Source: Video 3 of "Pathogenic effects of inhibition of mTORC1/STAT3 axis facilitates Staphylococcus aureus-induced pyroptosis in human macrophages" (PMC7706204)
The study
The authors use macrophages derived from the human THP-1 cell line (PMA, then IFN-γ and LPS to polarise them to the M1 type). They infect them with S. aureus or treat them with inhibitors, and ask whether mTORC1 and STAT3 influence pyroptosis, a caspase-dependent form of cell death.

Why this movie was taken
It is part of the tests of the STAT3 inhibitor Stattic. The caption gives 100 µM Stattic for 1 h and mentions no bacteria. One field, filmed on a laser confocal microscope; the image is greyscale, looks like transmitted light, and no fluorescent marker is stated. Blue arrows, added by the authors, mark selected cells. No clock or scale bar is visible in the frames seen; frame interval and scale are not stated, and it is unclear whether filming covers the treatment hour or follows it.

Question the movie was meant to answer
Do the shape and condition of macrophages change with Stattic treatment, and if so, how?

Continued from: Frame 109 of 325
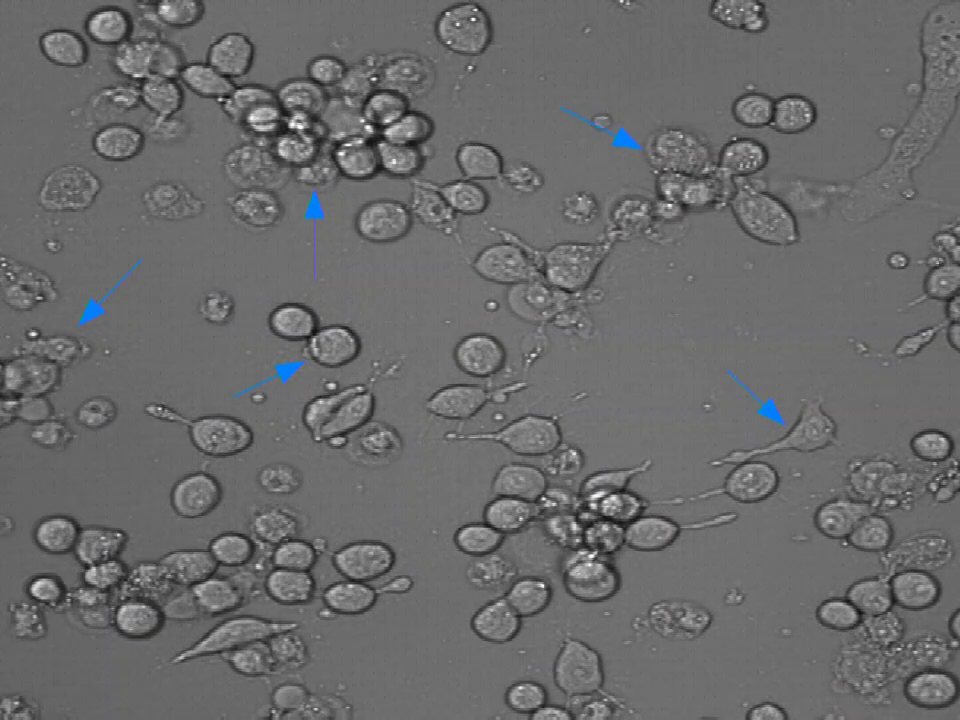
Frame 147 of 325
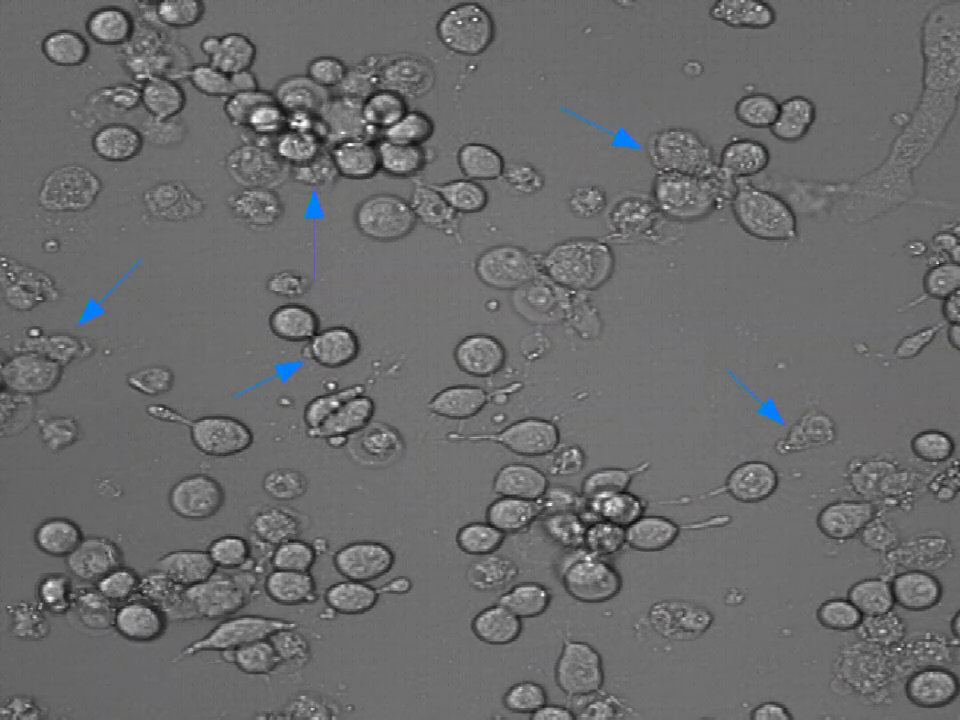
Death now reaches macrophages that had seemed spared, so for some of them the difference was timing rather than resistance. The right-hand arrowed spindle speeds up its withdrawal: early in the interval it pulls in most of its process within a few frames, leaving a bulb at the end, and rounds to a pear shape with a sharp border. Within about another five frames that border is lost and a small, faint, granular body remains. No balloon is visible, so its membrane probably failed without a lasting swollen stage. A small cell in the lower-right group also fades to a granular remnant before the end.

The two spread cells left of the upper-right group take the swelling route: they lose their points, round up and become wide, pale spheres, the right one leading. Detachment and cytoskeletal failure probably let water entering through a leaky membrane inflate them. Below the group's arrowed cell, several lobes become one large sphere late in the interval, repeating the earlier bleb-merging sequence. The round cell below the large upper cluster widens and pales gradually, and an angular lower-left cell rounds and pales.

New blebs appear on an upper-left cell, and one cell of the upper-right pair becomes notched, while the central pair stays refractile. Both routes fit pyroptosis or chemical necrosis.

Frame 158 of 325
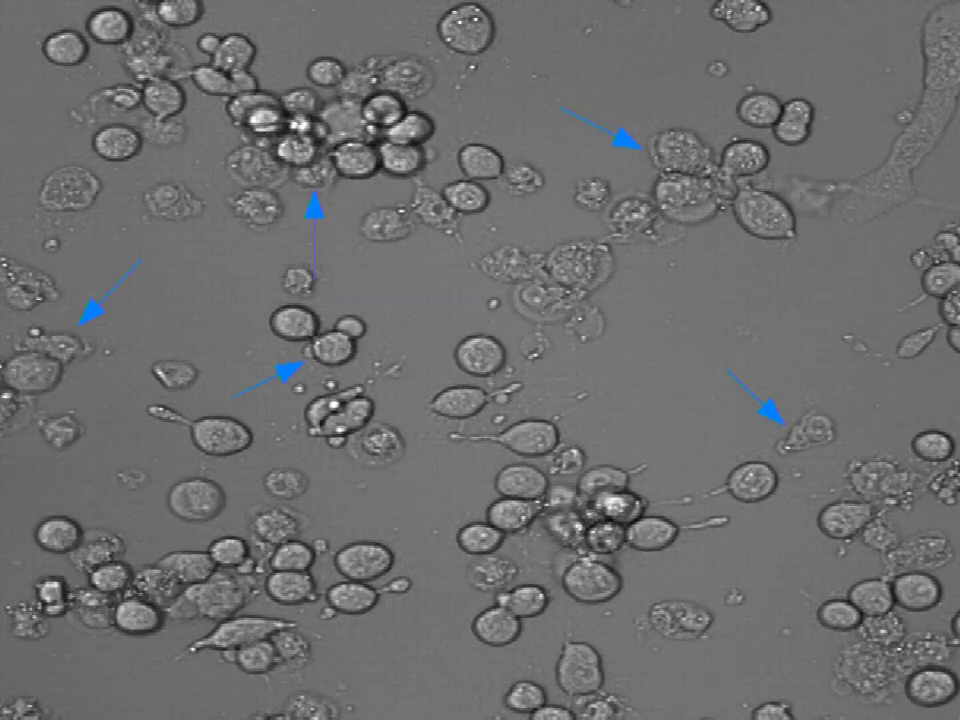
Several swollen macrophages now lose their envelopes abruptly, which points to rupture or sudden deflation once the membrane can no longer contain the cell. The wide, pale cell below the large upper cluster collapses to a smaller granular body at the start of the interval. The left of the two ballooned cells near the upper-right group holds its sphere until about the middle, then becomes a ragged remnant within a few frames, and a haloed cell at the top of the large upper cluster drops its envelope at about the same time. The left cell's right-hand neighbour swelled first but keeps its envelope, so the onset of swelling does not set the time of rupture. A pale cell in the lower-left cluster also turns faint and granular early.

The arrowed cell of the central pair is no longer quiet: a smooth bleb emerges and steadily grows while the main body stays refractile. Cytoplasmic pressure is probably pushing out membrane where the cortex has weakened. The notched cell in the upper-right pair becomes clearly two-lobed, perhaps by similar blebbing. Since earlier blebs were sometimes reabsorbed, neither cell is necessarily committed to death.

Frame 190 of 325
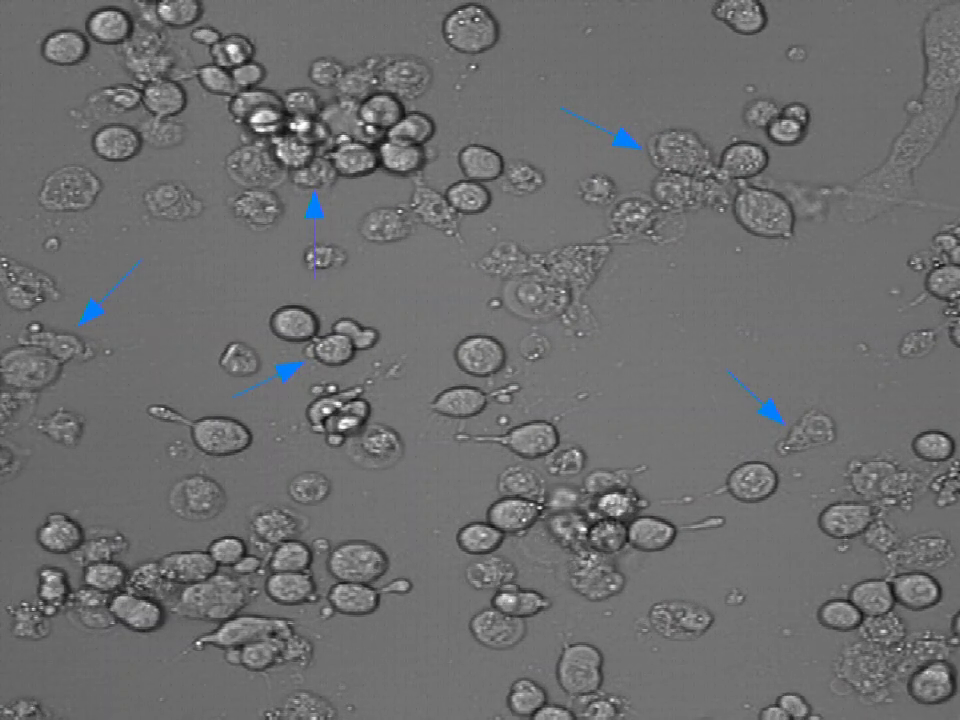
Membrane failure now sweeps through the lower central cluster, but its macrophages take different courses. The cell at its upper right briefly pales and swells, then loses its envelope; the one at its upper left fades while keeping a rounded outline. The large sphere below keeps its border until past mid-interval, then abruptly becomes a granular remnant, as expected if soluble cytosol escapes through a ruptured membrane while organelles and cytoskeleton stay behind. Early on, the remaining balloon of the pair near the upper-right group and the sphere below that group's arrowed cell deflate in the same image; whether one disturbed the other or this is chance cannot be told. Rupture is not inevitable: the pale cell just below that pair keeps a thin envelope around its body, and the round cell left of centre swells, fades and becomes granular within a persisting outline.

Blebbing is also spreading among still refractile cells. The central arrowed cell's bleb is not reabsorbed but divides into lobes, and similar lobes appear near the lower right and lower left, probably where the cortex weakens under pressure. In the upper-right pair, the round neighbour swells, pales and shrinks to a granular remnant while the lobed cell stays refractile, so blebbing does not reliably predict which cell fails first. The pathway remains unresolved.

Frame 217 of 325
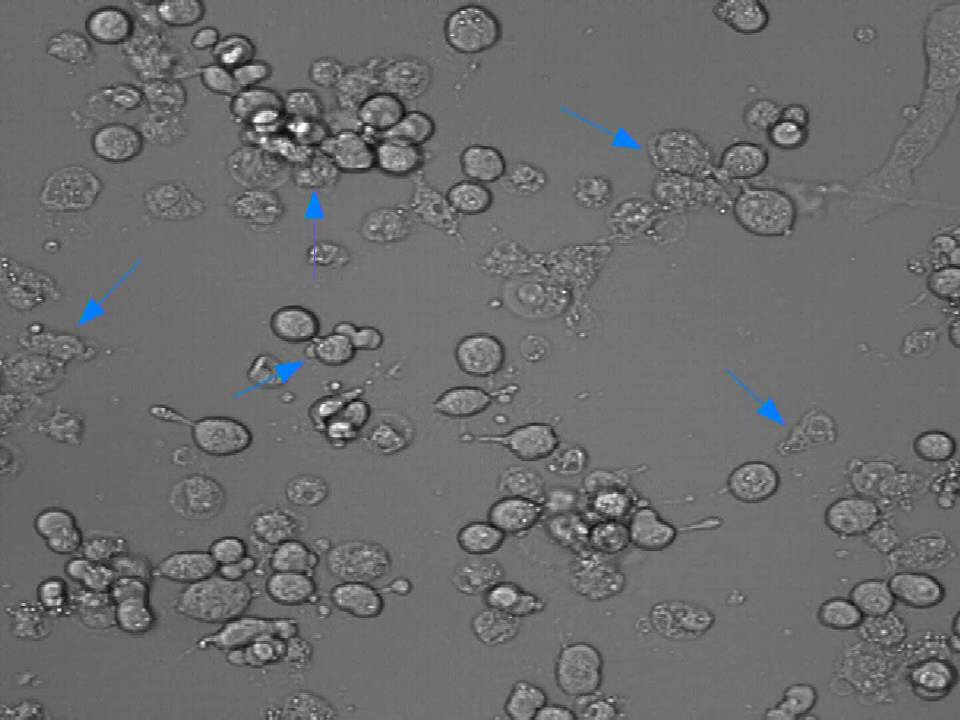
Membrane failure and blebbing now advance together in different macrophages. In the upper-left chain, the outermost round cell collapses early to a faint granular remnant, and another keeps its refractile border until near the end before turning pale. The large sphere at the left margin also deflates late. By contrast, the broad cell at the right end of the lower-left cluster loses its dark border within the first half of the interval yet keeps its full oval outline. Its cytosol has probably leaked or been diluted through a permeable membrane that does not collapse, so contents can be lost without visible rupture.

Elsewhere in that cluster, lobes grow steadily on several refractile cells, turning one into a two-lobed body; a cell in the lower central cluster becomes notched too. Pressure probably drives cytoplasm through weakened cortex, and persistent refractility argues against major cytosol loss there yet. The central arrowed cell keeps its lobes without lysing, so blebbing can last a long time.

The teardrop cell of the upper-right group rounds and broadens, probably through weakening adhesion or early swelling. Gasdermin pores and Stattic's chemical toxicity remain indistinguishable.

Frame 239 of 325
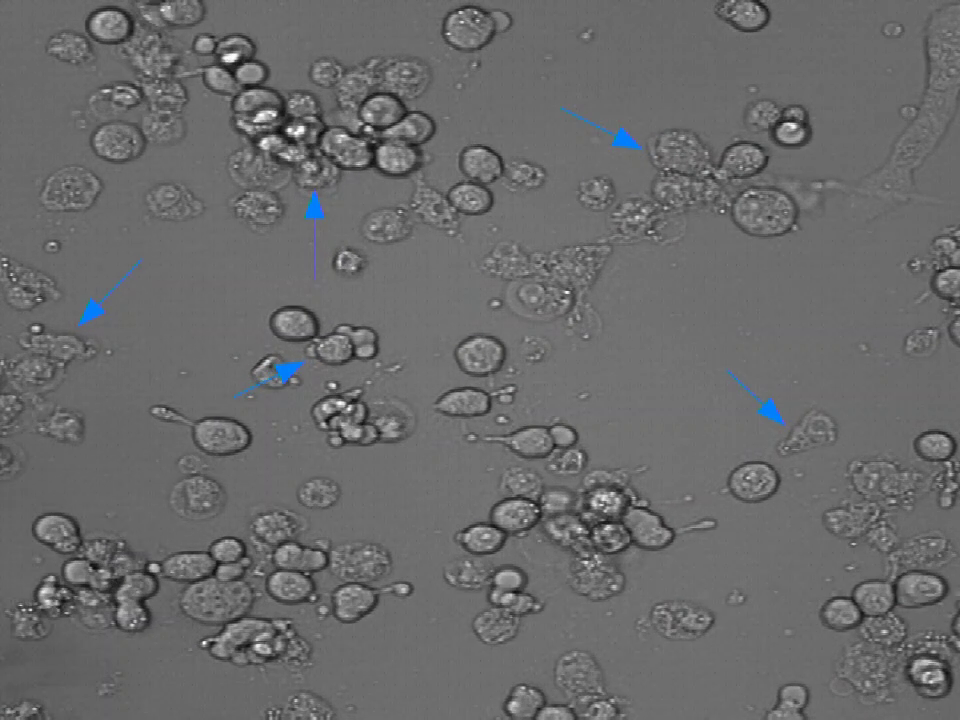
Blebbing now spreads to macrophages that had stayed smooth, while a few others lose their membranes. The central cell with a thin tail pushes out a smooth lobe opposite that tail, starting around mid-interval and enlarging to the end. A lobe also appears on the large round cell near the top edge, and the central arrowed cell gains lobes while staying refractile. Cytoplasm probably flows through local cortical gaps under pressure; because the tail persists, this is a local failure rather than a general loss of cell shape.

The elongated cell near the bottom edge runs the swelling route quickly: it rounds, widens and pales, then late in the interval collapses to a granular remnant. A lower-right cell becomes a ragged remnant early, without a clear balloon. The former teardrop cell of the upper-right group loses its point and becomes a broader, paler sphere, supporting early swelling over mere detachment. None of this separates pyroptosis from chemical toxicity.

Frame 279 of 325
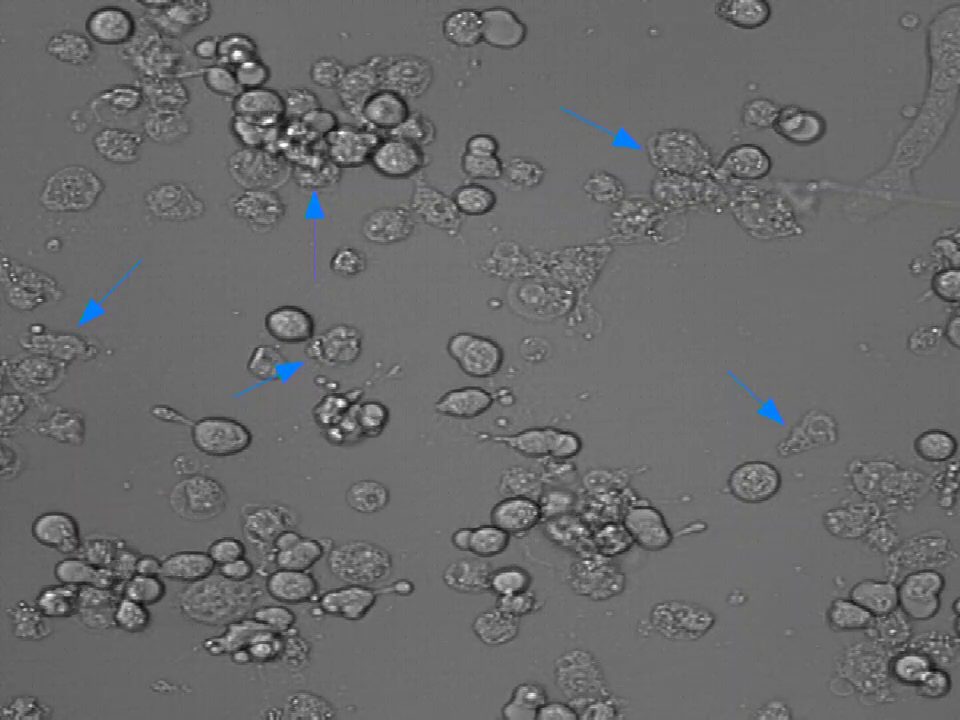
The arrowed cell of the central pair, long the most persistent survivor, now completes the route to lysis. Its lobes first fuse into one large bleb, the bleb and body then merge into a single smooth sphere, and within about ten frames this collapses to a ragged, granular remnant. Loss of the last cortical constriction probably lets the contents mix just before the membrane fails. A two-lobed cell at the bottom edge, partly out of view, appears to do the same, rounding into one sphere and then collapsing. Prolonged blebbing therefore delayed death rather than prevented it, although blebs elsewhere need not be equally terminal.

The broad, pale sphere of the upper-right group also loses its taut border just before mid-interval, confirming that it was swelling. A round cell in the upper-left chain and one at the right of the large upper cluster collapse too.

Blebbing advances in others: the lobe on the cell near the top edge grows steadily to nearly body size and stays smooth beside a granular body, suggesting that fluid cytosol enters it while organelles are held back. The round cell right of the central pair forms a lobe late. Whether gasdermin pores or chemical damage starts this remains unresolved.

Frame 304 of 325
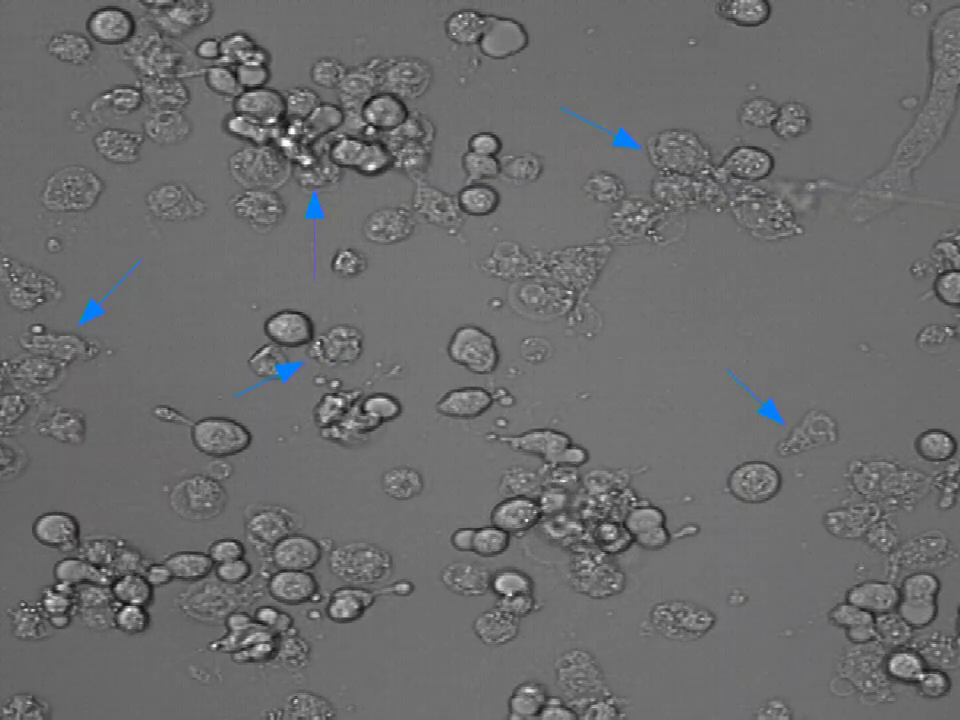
Bleb merging again comes just before membrane failure, now in the lobed macrophage of the upper-right pair. Its lobe and body merge into one smooth cell in the first third of the interval, which then pales and collapses by just past midway to a granular remnant like its neighbour's. This repeats the course of the central arrowed cell, so loss of the last cortical constriction may mark a late step before lysis. Merging is not always quickly fatal, though: a multilobed cell in the lower-left cluster becomes one sphere and stays refractile to the end of the interval.

The round cell at the lower right of the large upper cluster takes the smooth route, widening and paling briefly before its envelope goes. In the lower-left cluster, a broad, flat cell filled with small dark vacuoles loses its oval border early and leaves a faint, irregular residue. The upper-cluster cell's neighbour grows a lobe, as do lower-right cells, probably as pressure finds weakened cortex. The cell right of the central pair evens out its outline, yet its lobe stays smooth and distinct from the granular body, so it has not been reabsorbed. A small remnant below the multilobed central cell drifts slowly, suggesting lost adhesion. These shapes still fit either pyroptosis or chemical necrosis.

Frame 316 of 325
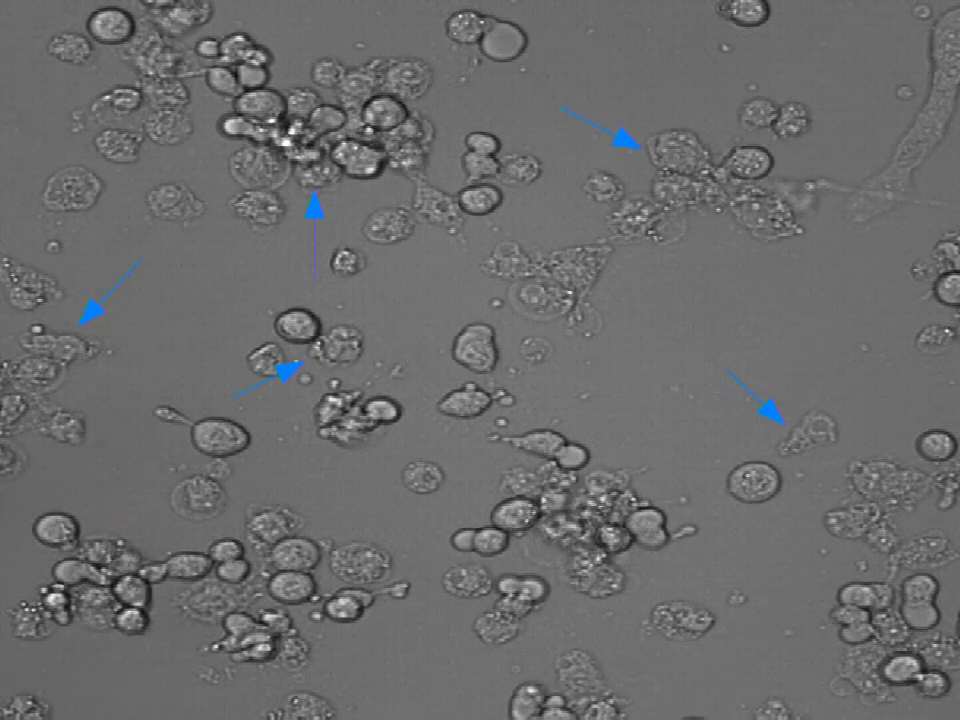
Blebbing dominates this interval among the remaining refractile macrophages, and I see no clear new lysis. The tailed cell above the lower central cluster steadily inflates its small lobe into a smooth sphere, while its tail and granular body persist. Pressure probably drives fluid cytosol through a gap in the cortex, with organelles held back. A compact cell below that cluster becomes two-lobed from about mid-interval, its spindle-shaped neighbour above the cluster gains a small bud, and a lower-right cell divides into several lobes. The cell right of the central pair begins to notch where its smooth lobe meets the granular body.

In the large upper cluster, two adjoining bodies become one outline, possibly another bleb merging, though overlap leaves this uncertain.

The lower-left cell whose lobes had fused into one sphere pales slightly, so its fusion may not have been a recovery; early loss of volume control would look like this. The central pair's round cell and a lysed remnant below it shift sideways, probably through weak adhesion. Lysis thus remains staggered, and its trigger unresolved.

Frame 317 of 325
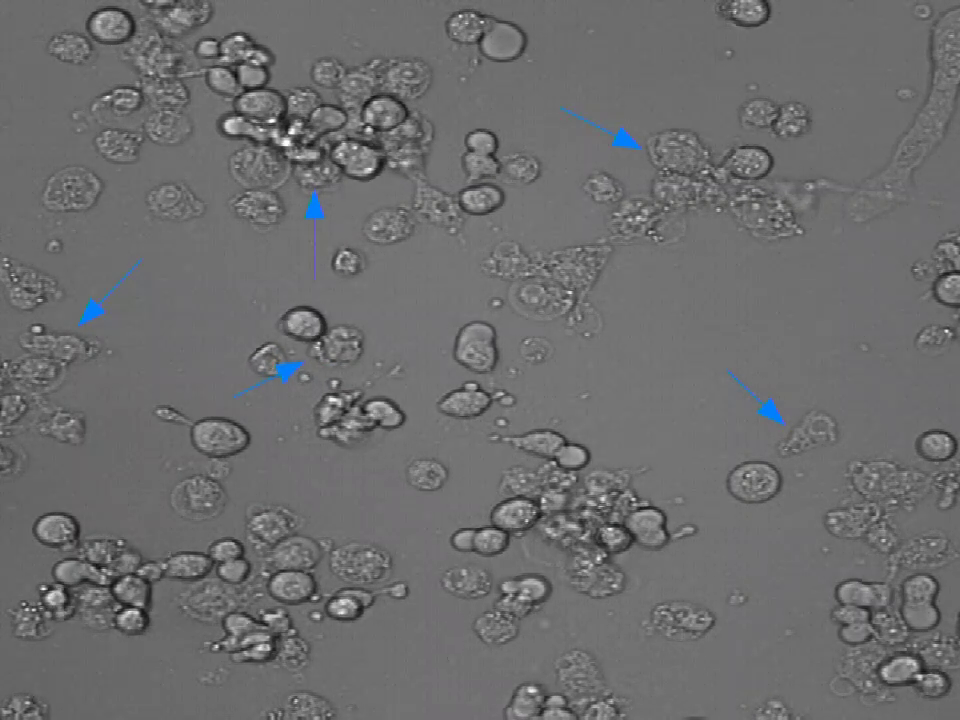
The round macrophage in the lower-left cluster that had begun to pale now loses most of its refractile border in a single step, while its outline stays round and about the same width. This supports the earlier suspicion of failing volume control. Its cytosol is probably becoming diluted or leaking through a permeable membrane that has not yet collapsed. The refractile cell touching it is unchanged, so the failure still stays within one cell.

Blebs elsewhere remain mobile. The round lobe on the multilobed cell below the central pair stretches into a curved, kidney-like form, and two lobes on the cell below the lower central cluster look more like one elongated body. Pressure-driven cytoplasm probably shifts between lobes where the cortex gives way, though rolling of a loose cell could look similar. The cell right of the central pair becomes smoother but stays notched.

The central pair's round cell shifts slightly again, consistent with weak adhesion. The trigger remains unresolved.

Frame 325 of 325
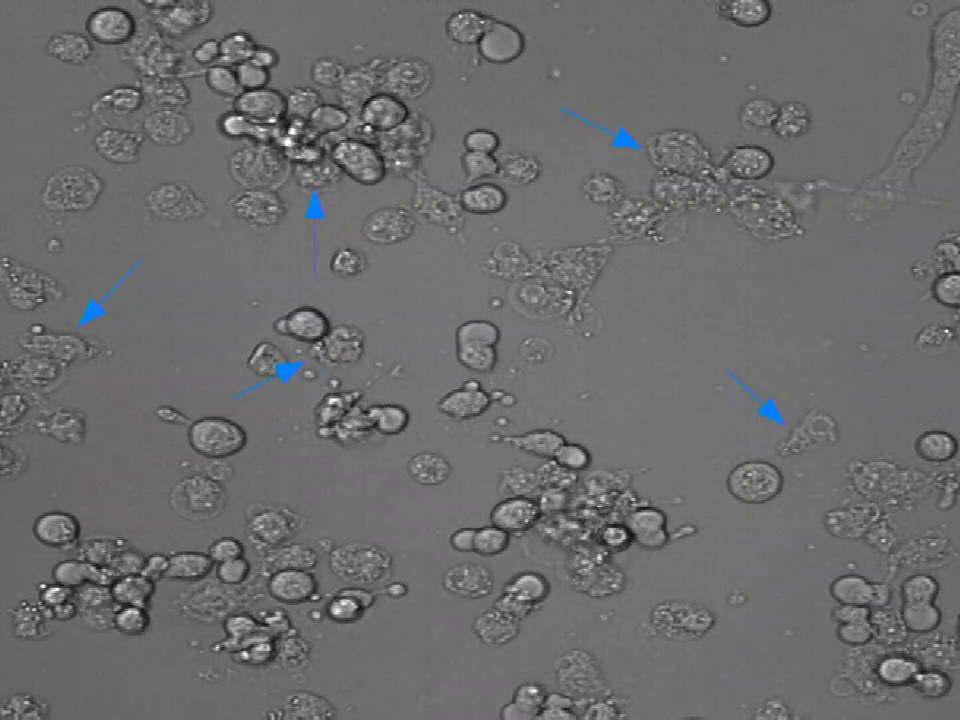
The pale round macrophage in the lower-left cluster now completes membrane failure. It collapses early in the interval to a faint, granular remnant, while the refractile cell touching it stays intact. Its fading was therefore a late step before lysis, probably dilution or leakage of cytosol before the envelope gave way. This is the cell whose lobes fused about twenty frames ago, so here too bleb merging preceded death, only with a longer delay.

Blebbing continues in cells that still hold their contents. The central pair's round cell, smooth until now, pushes out a small bud that persists, and the cell to its right deepens its notch into two clear lobes, one smooth and one granular. The lobe of the multilobed cell below rounds up again, so such shapes remain mobile.

Over the movie, macrophages round, bleb, often swell, and lyse one by one, yet many remain refractile at the end. That shows progressive injury during filming, but without an untreated control or a caspase or gasdermin readout it cannot separate STAT3 loss or pyroptosis from Stattic's chemical toxicity.

